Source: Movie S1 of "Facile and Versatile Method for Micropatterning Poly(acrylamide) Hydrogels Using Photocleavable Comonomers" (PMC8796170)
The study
The authors build light-sensitive caged amines into soft poly(acrylamide) gels, uncage them with UV light in chosen shapes, and attach small molecules or cell-adhesive ligands to the exposed areas. They then culture cells on these gels.

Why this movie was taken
It is part of the tests of gels patterned in lines with adhesive ligands. Live primary human dermal fibroblasts (pHDF) are filmed by phase contrast in a single panel; there is no fluorescent marker. The text cites the movie where it describes lines carrying the cyclic RGDfK peptide, an integrin ligand attached by click chemistry; the movie's own title does not name the ligand, so this is likely but not certain. The ligand lines are not labelled in the frames. The printed clock, in whole hours, runs from 0 h to 11 h over 145 frames; the frame interval is not stated. Scale bar 100 µm.

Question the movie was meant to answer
How do the shape and position of fibroblasts on a line-patterned gel behave over several hours?

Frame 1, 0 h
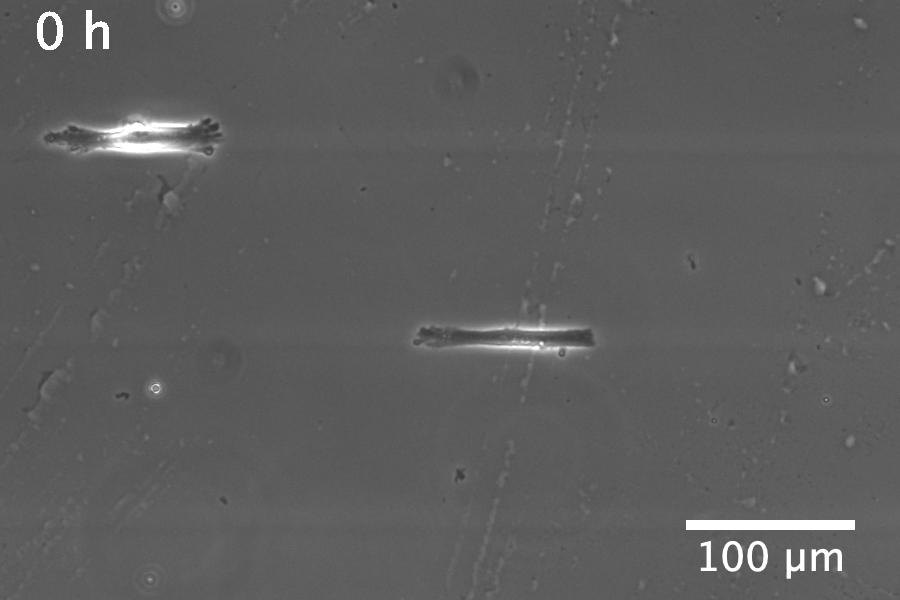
Two human dermal fibroblasts are already spread and polarised along one shared axis, as expected if each is held on a narrow adhesive line. Poly(acrylamide) itself resists protein adsorption and cell attachment, so a fibroblast can grip only where integrins find ligand, probably cyclic RGDfK, which mainly engages αv integrins. In fibroblasts generally, engaged integrins cluster into adhesions coupled to actin; polymerising actin pushes the ends outward while myosin II pulls between them, and the balance sets length, tension and migration. On a line this machinery can work in only two directions, so the movie asks whether the cells stay confined, and whether they shuttle, stretch or retract along it.

Both cells span about 100 µm but only some 10–20 µm across, with smooth, straight flanks, consistent with a cortex under tension where sideways adhesion is denied. Faint parallel bands continue beyond the cells and probably mark the unlabelled lines. The bright halo along the upper cell suggests a thicker, more rounded body than the lower one's. Its two ends carry blunt, finger-like lobes, and the lower cell has similar ones at one end and a blunter opposite end. These may be protrusions probing the line or remnants of retraction; a single frame cannot tell, nor show which way either cell will move.

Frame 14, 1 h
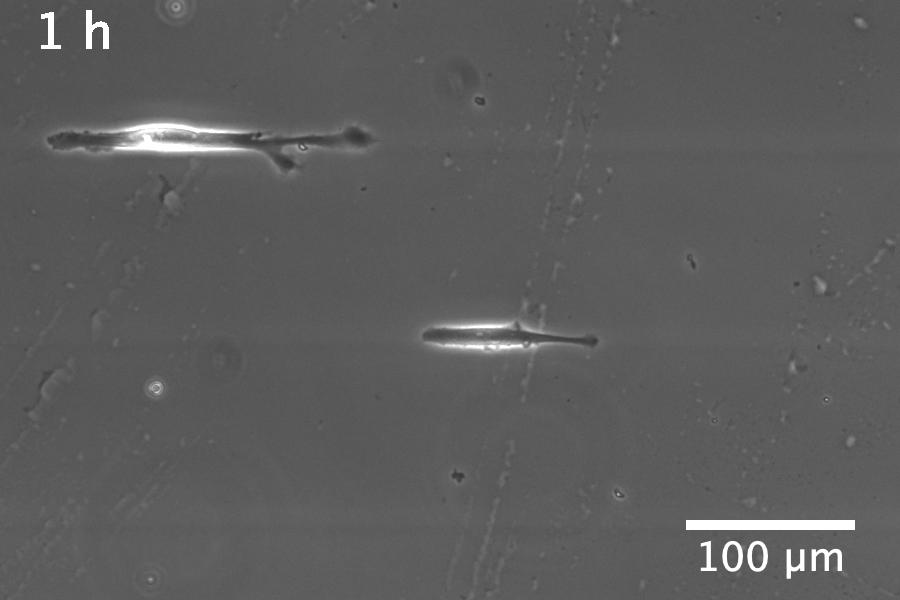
The upper fibroblast has polarised toward one end, sending a long process along its axis while its opposite end stays anchored. It has stretched from about 105 to 195 µm, so this is elongation rather than migration of the whole cell. The lobed end first forked, then most of the extension came in a brief burst that carried the tip past 200 µm. That tip did not hold: it rounded into a bright-edged swelling and slid back, shortening the cell by about 25 µm, while a new thin fan spread from the shaft behind, overtook it and rebuilt the reach. Actin-driven protrusion is probable, with the second front apparently gripping where the first had lifted, and this supports reading that end's lobes as probing protrusions. A side branch veers off axis, perhaps past the line's edge, so confinement is not perfectly strict.

The lower cell keeps its length of about 105 µm, but one half has thinned into a narrow tail with a small bulb still anchored. Its body is now gathered toward the other end, whose lobes have smoothed out. Myosin-driven contraction against a lasting adhesion could do this, but it is too early to call the tail a trailing edge.

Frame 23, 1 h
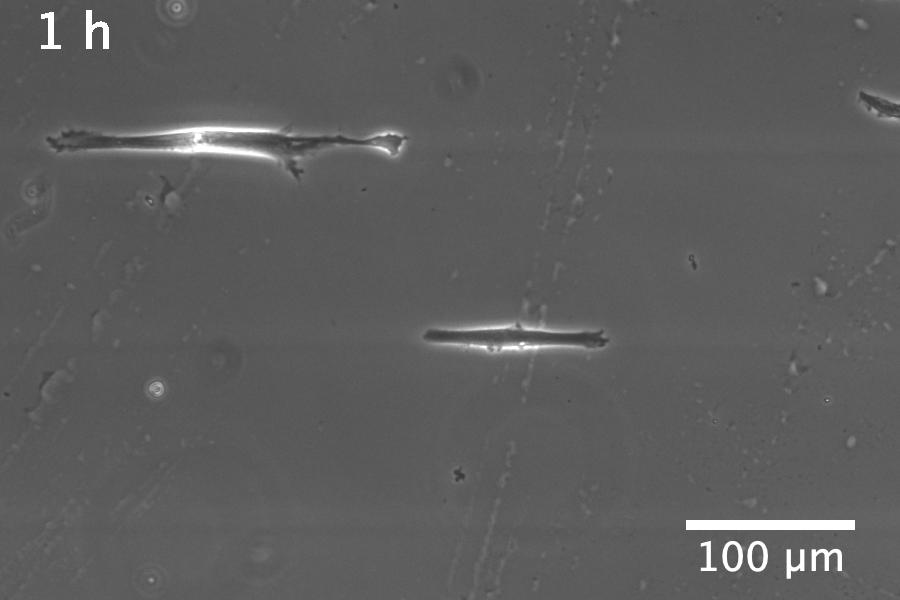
The upper fibroblast's leading end is cycling between protrusion and retraction while the cell body follows it. The leading process first advanced about 20 µm, withdrew by roughly 35 µm, then regrew. The cell now spans about 215 µm. Actin polymerisation probably drives each advance, with contraction winning when the tip's adhesions are too weak; loss of adhesion alone could also explain the recoil. The thick central body has moved some 30 µm toward that end, but the opposite end stays anchored, so the rear has not yet released. Off-axis spurs appear on both flanks and are repeatedly withdrawn or remodelled, fitting poor grip beyond the line.

The lower cell's narrow tail has refilled, grown lobes and advanced slightly, leaving an even spindle. This argues against a trailing edge: that end can still protrude.

A dark, oblique strip has just appeared at the far side of the field. It reached more than 20 µm into view within one frame step and lies about 20 µm off the upper cell's axis, so it is more likely drifting debris than a third cell's process.

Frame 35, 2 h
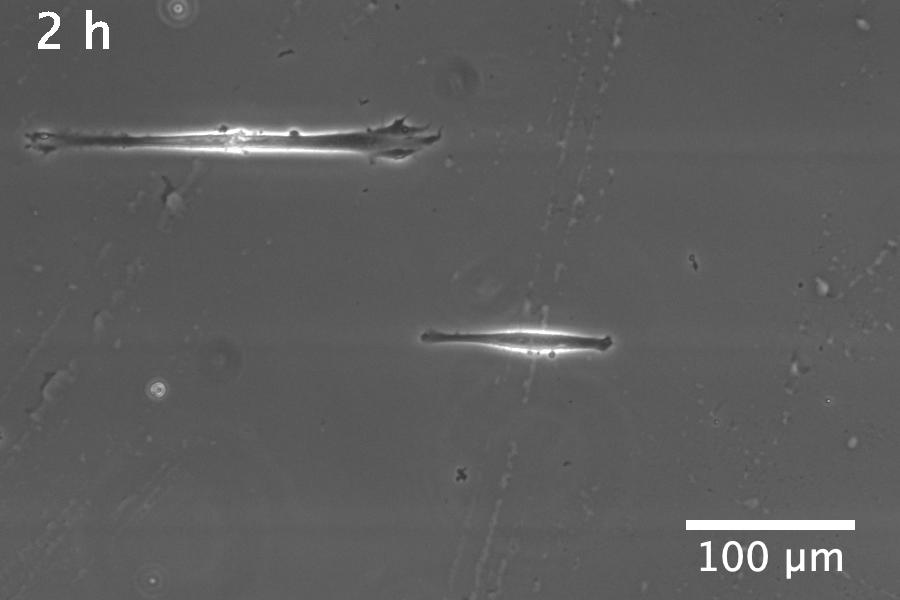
The upper fibroblast is now stretching from both ends, reaching about 250 µm. Its leading tip first failed: the thin process shortened by nearly 20 µm while the tip rounded into a bright knob, probably lifting off the gel as its adhesions weakened and contraction won. New dark lobes then grew out beyond the knob as it slid back toward the body by some 15 µm or more, and a second bead was bypassed in the same way, so the front leapfrogged to about 20 µm beyond its earlier reach. The thin shaft has filled into a broad front split into several lobes, and the large flank spur has gone. A wider front probably holds more adhesions, though none are visible here.

The opposite end has also advanced outward, by about 13 µm, so calling it a rear awaiting release was premature. The bright central region still shifted roughly 20 µm toward the leading end.

The lower cell barely lengthened, but its arms narrowed and its middle became thicker, with small knobs holding both ends. Contraction between anchored ends is plausible.

The oblique strip was gone within one frame step, as expected of drifting debris.

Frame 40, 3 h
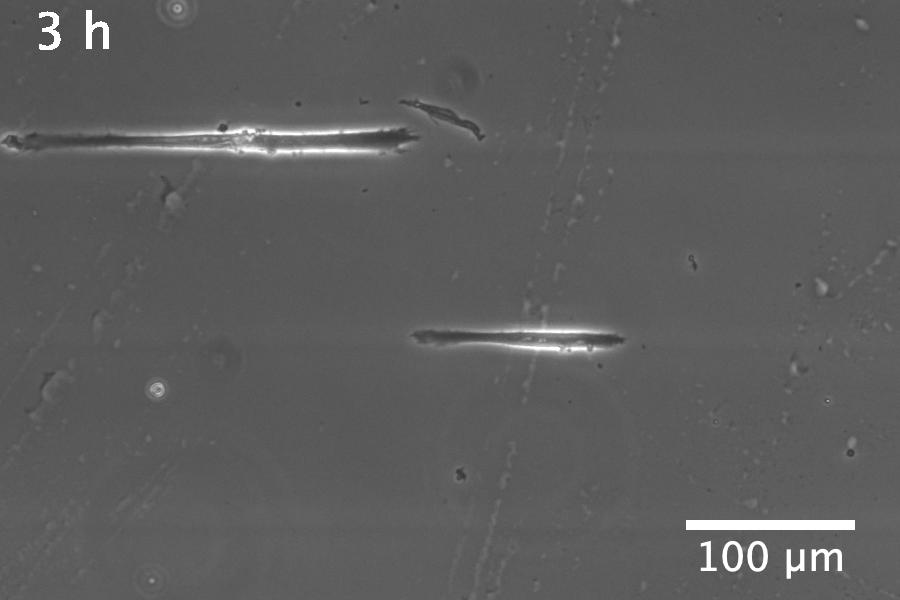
The upper fibroblast is shifting its reach toward its formerly anchored end: that end advanced about 15 µm, mostly in one early step, while the broad front held and then gave up about 13 µm, mostly late. The cell still spans roughly 250 µm and its bright central region has barely moved, so the ends have changed without the body following. The front's splayed lobes folded in to nearly the width of the shaft, as expected if off-line lobes lacked firm integrin grip. Tension transmitted between the ends could favour retraction of the front, but independent fluctuations are equally possible. The advancing end first forked, then tapered to a knob at the field's edge.

The lower fibroblast lengthened from about 112 to 127 µm by extending both ends as its thick middle flattened, so spreading now outweighs any contraction.

A wrinkled strip tumbled freely across both cells' surroundings, far too fast for crawling, so it is floating debris.

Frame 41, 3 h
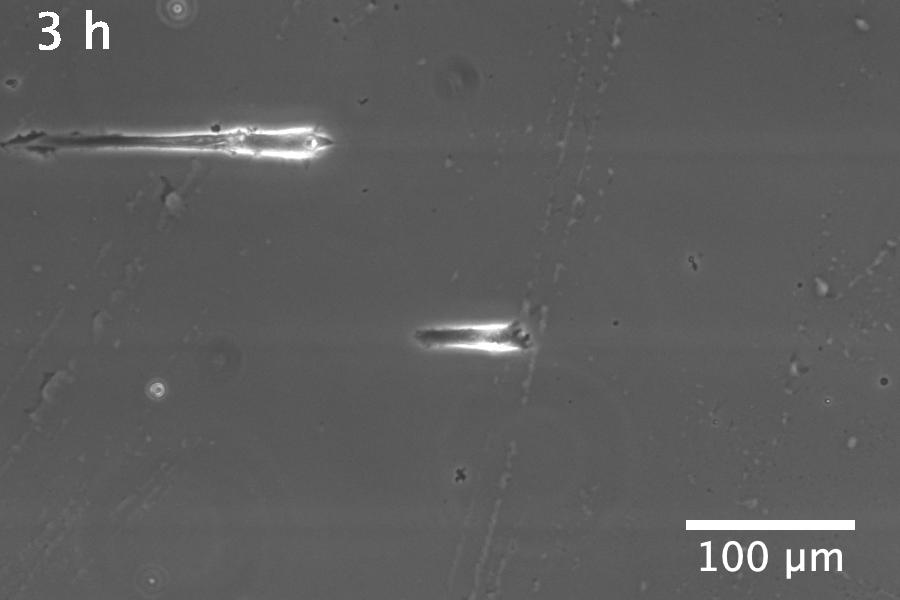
Both fibroblasts have lost hold at the same end and recoiled along their lines, so contraction now outweighs adhesion there. The upper cell's front withdrew about 50 µm, leaving a short pointed tip behind a thick, bright-haloed body with a rounded, bleb-like bump. Its bright central region barely moved. The opposite end still reaches the field's edge, now with small spurs, and at least 195 µm of cell remains in view. The earlier late pullback of this front was probably the start of this collapse.

The lower cell shortened from about 127 to 70 µm. Its retracted end is broad and ragged, its other end nearly fixed, and its body thicker, as expected when cytoplasm gathers after release. Without advance at the held end, this is shortening rather than completed migration, and it reverses the recent spreading.

Myosin II pulling against weakened integrin adhesions is the likely cause. The matching direction may be coincidence or a shared disturbance such as fluid flow. Neither cell left its axis.

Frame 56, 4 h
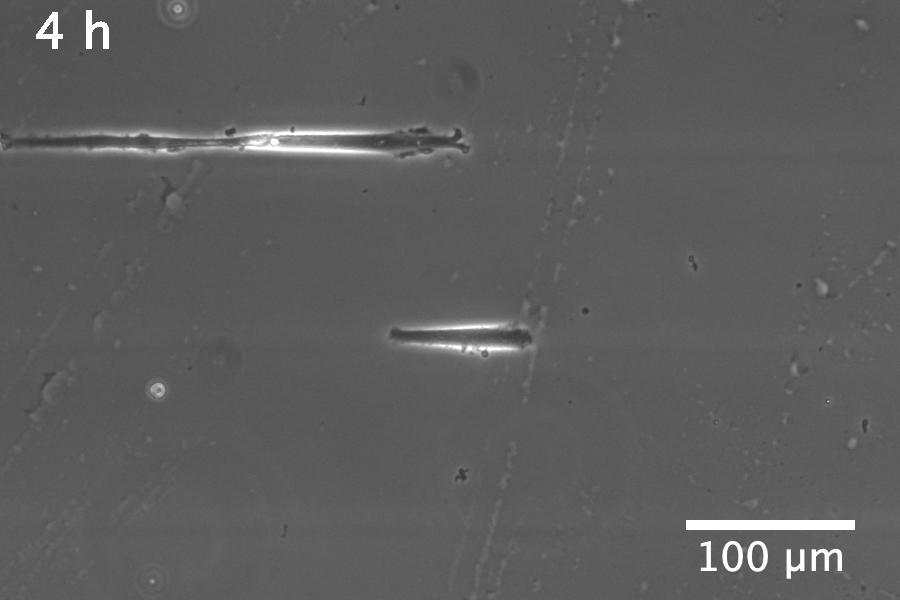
The upper fibroblast has rebuilt its collapsed front and re-extended about 80 µm, so the collapse was a reversible loss of grip. The blunt end first spread into a thin, ragged fan about 35 µm wide, with little forward gain. The fan then narrowed and a process shot out along the axis by roughly 40 µm. This fits actin-driven spreading in many directions, with only the on-line part holding. The tip advanced further on a thin neck, slipped back about 13 µm, then regrew as the neck filled. The central body followed by only about 18 µm while the other end held near the field's edge, so the cell now spans at least 275 µm, its longest yet.

The lower fibroblast extended its previously held end about 15 µm early on, then stalled at about 85 µm, while the collapsed end smoothed without advancing. Release followed by opposite extension makes its shift a real, inchworm-like step. The cells now grow from opposite ends, which weakens the idea of one lasting directional disturbance, such as flow, acting on both.

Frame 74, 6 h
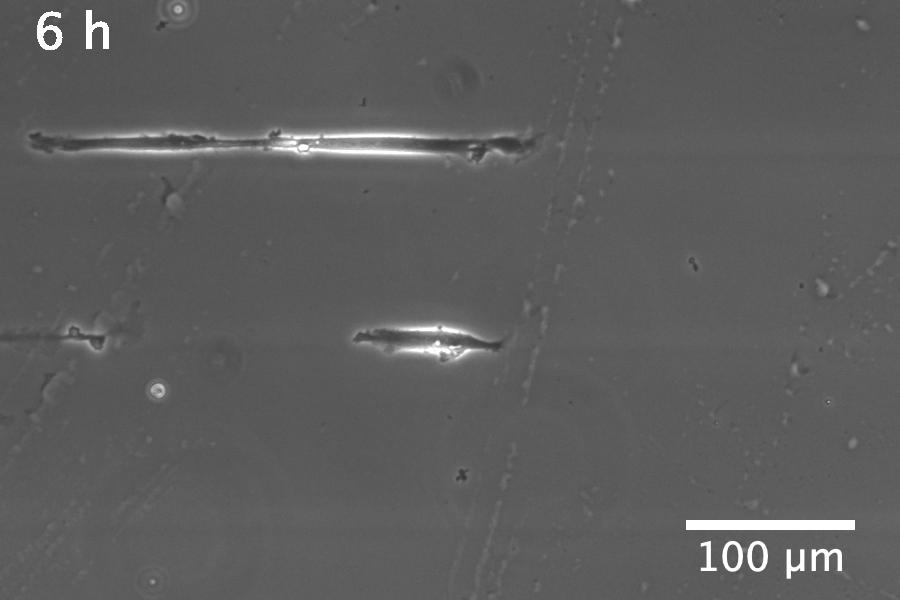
Both fibroblasts are alternating release at one end with growth at the other. The upper cell's front stalled, then advanced about 40 µm. Its opposite end let go only after that advance began, withdrew more than 30 µm, then regrew about half the loss. Tension from the pulling front may have broken those adhesions. The bright centre followed by about 17 µm, and the cell now measures about 300 µm.

The lower cell lost its grip at one end and then at the other. It first advanced its previously extended end by another 15 µm, and the opposite end recoiled about 30 µm. Three frame steps later, within a single step, the advanced end recoiled about 50 µm, gathering the cell into a bright ball under 40 µm long and leaving a small dark remnant where its tip had been. The cell then re-spread, regrowing nearly 60 µm along the line, so this was failed adhesion rather than division or death. Both ends finish about 20 µm further in the direction of its earlier step, so that drift continued despite the recoil; the other end has thinned to a tail.

A new process, probably a third fibroblast's, entered along the lower cell's axis as a broad fan, then narrowed to a knobbed tip. Its sustained on-axis advance distinguishes it from drifting debris. It was only just entering, over 200 µm away, when the lower cell collapsed, so contact cannot explain the collapse.

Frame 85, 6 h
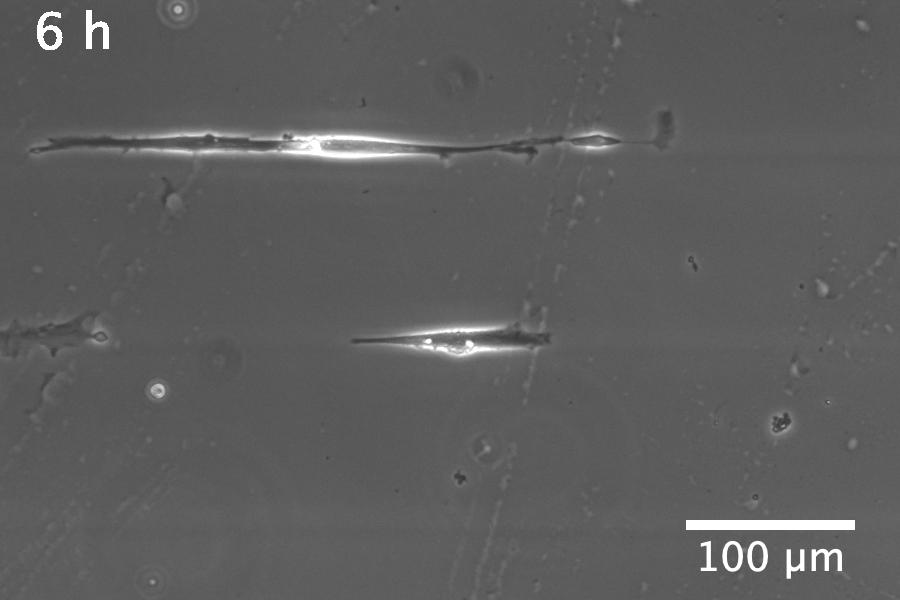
The upper fibroblast is extending by leapfrogging protrusion, running its front about 80 µm ahead and stretching to roughly 380 µm, its longest yet. The widened tip first raced forward on a thin thread. A new thin, dark fan then spread beyond it, while the old tip gathered into a bright-haloed bead that slipped back about 10 µm. Probably the new fan gripped fresh ligand as the older swelling loosened. The opposite end lost grip early: within one frame step its thick part pulled back about 40 µm, leaving a thin thread whose tip stayed put. Cytoplasm then refilled along that thread and the end recovered its former reach, so a surviving retraction fibre probably guided the recovery. The body followed by only about 10 µm, so reach again outpaces translocation.

The lower fibroblast's narrow tail spread into a blunt front and advanced about 28 µm. The other end held but sharpened into a taper, lengthening the cell to about 117 µm; its body shifted too, so front and rear have swapped roles.

The probable third fibroblast's process overreached, curled and recoiled to a rounded knob, then refilled as a broad, lobed front. It remains about 145 µm from the lower cell.

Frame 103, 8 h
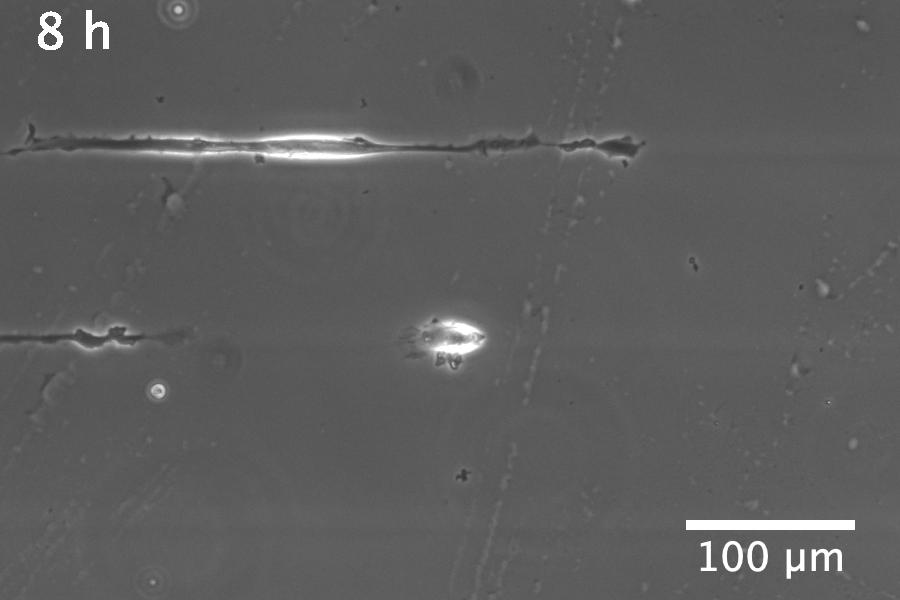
Both ends of the middle fibroblast, the original cell on the lower line, have failed almost together, so tension overcame adhesion throughout the cell. Its tail had first shortened, then sent out a thin fan and gripped again, stretching the cell to about 138 µm. Just before the interval ended it collapsed to about 50 µm, the ends recoiling over 40 µm each toward a thick, bright-haloed body with a ragged fringe on one side. Myosin-driven recoil from an overstretched state is probable; rounding for division or cell damage remains possible, and re-spreading would favour recoil.

The upper fibroblast's far fan did not hold, weakening the idea that it gripped fresh ligand: it balled into a bead on a fine thread and slid back about 30 µm. The thicker front behind withdrew roughly 40 µm, then regrew, met the bead and pushed new fans past it, restoring most of the lost reach. Meanwhile the opposite end advanced to the field's edge and the body shifted slightly that way; length stays at least 380 µm.

The probable third fibroblast advanced about 50 µm behind a thin fan, but never came within about 85 µm of its neighbour, so contact did not trigger the collapse.

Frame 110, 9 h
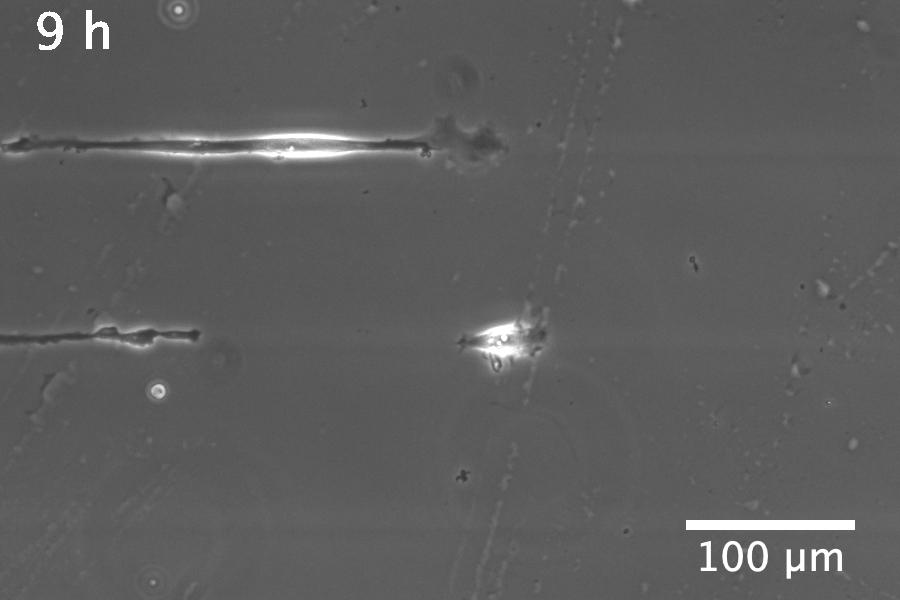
Both cells whose grip failed have recoiled and then spread again, so contractile recoil with recovering adhesion fits better than terminal damage. The middle fibroblast rebuilt both ends quickly, reaching about 85 µm, which supports recoil from overstretch; no division followed. Its end facing the third cell then snapped in by about 40 µm while the opposite end advanced. After a partial regrowth that end released again, leaving a cell about 55 µm long, with its body shifted some 30 µm away from the third cell. This is another inchworm step.

The upper fibroblast lost its long reach: the tip balled into a bright bead and the front withdrew nearly 100 µm, with almost no body movement. Each new splayed tip crumpled until a thin fan, about 35 µm wide, spread past the shaft, as after its 3 h collapse. The fan is probably a lamellipodium, broader than the line seems to support, so its off-line parts may not hold.

The third fibroblast's process consolidated its fan into a thicker, knobbed tip without advancing. The gap to its neighbour never closed below roughly 95 µm.

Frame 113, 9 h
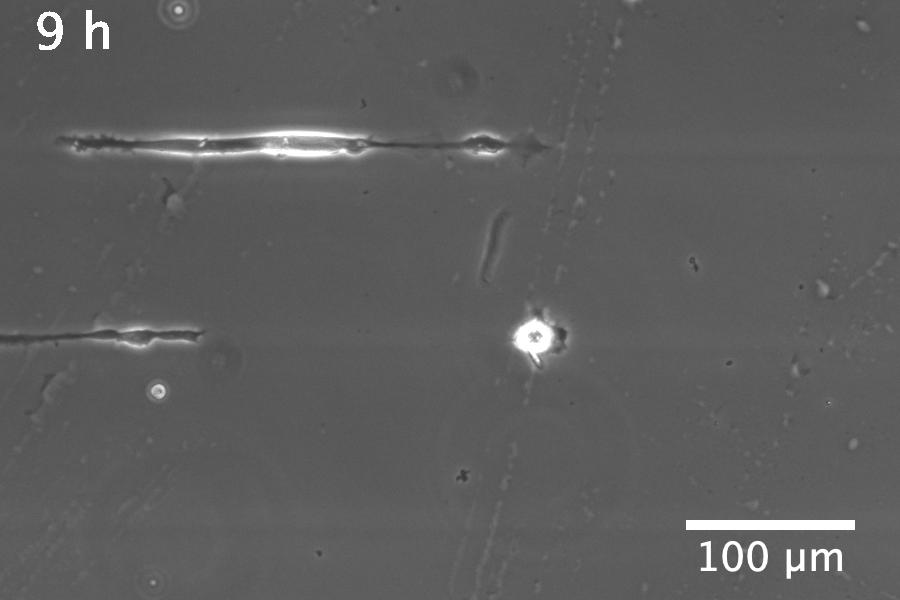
The middle fibroblast has recoiled into a near sphere after briefly re-spreading, so its recovered adhesion again failed at one end. It first extended both ends to about 77 µm, then in one frame step the end facing the third cell snapped in by about 45 µm while the opposite end held, gathering the cell into a bright ball about 20 µm wide with a ragged fringe. This speed favours contractile recoil over rounding for division, but only re-spreading or cleavage will settle it. The third cell's tip barely moved and stayed over 130 µm away, so contact was not the trigger.

The upper fibroblast's fan folded in toward the line, as expected if its off-line parts lacked grip. Its neck then thinned and the old tip beaded as a small new fan reached beyond it, advancing the front almost 30 µm. The opposite end then withdrew a similar distance from the field's edge while the body stayed put; front tension may have broken its adhesions, but the coincident collapse below leaves a shared disturbance possible.

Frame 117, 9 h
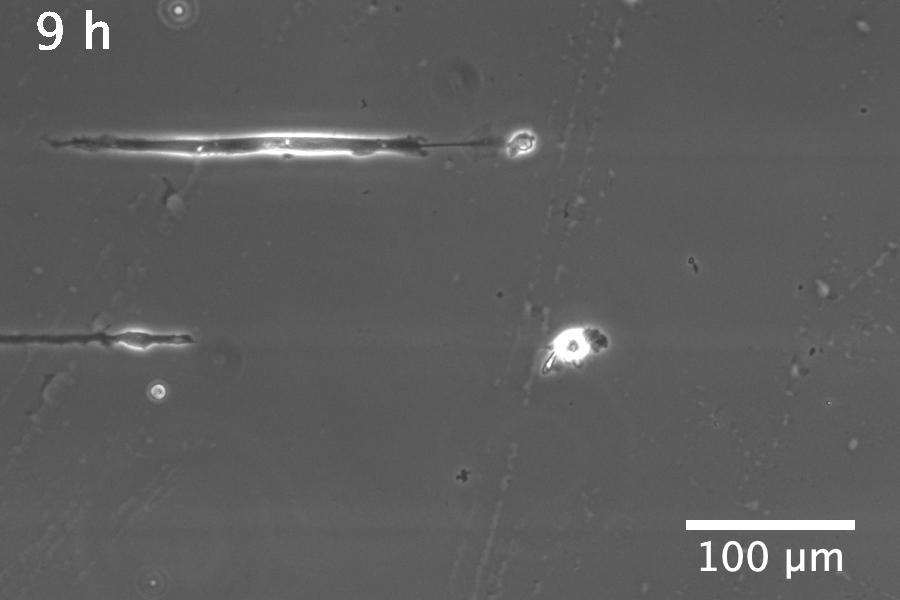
The middle fibroblast has re-spread and then snapped back into a sphere, which favours repeated contractile recoil over rounding for division. Both ends grew at once, reaching about 50 µm within one frame step and then about 82 µm. In the last step the end facing the third cell recoiled nearly 50 µm while the opposite end held, carrying the body about 22 µm away from the third cell. An off-axis spur that persisted during spreading reached toward a dark mark on a scratch-like track across the gel, and was then pulled free. That mark was already there before the spur formed, so the surface blemish, rather than patterned ligand, may have given the spur its foothold. The third cell's tip stayed over 150 µm away.

The upper fibroblast's far fan first thickened as the old bead shrank, probably taking up its cytoplasm. The fan then folded, balled up and slipped back about 15 µm on a thin thread, so this leapfrog also failed to hold. Behind it the thick shaft pushed forward about 35 µm, while the opposite end regained some 9 µm. The two late failures pulled in opposite directions, arguing against steady flow as a shared cause.

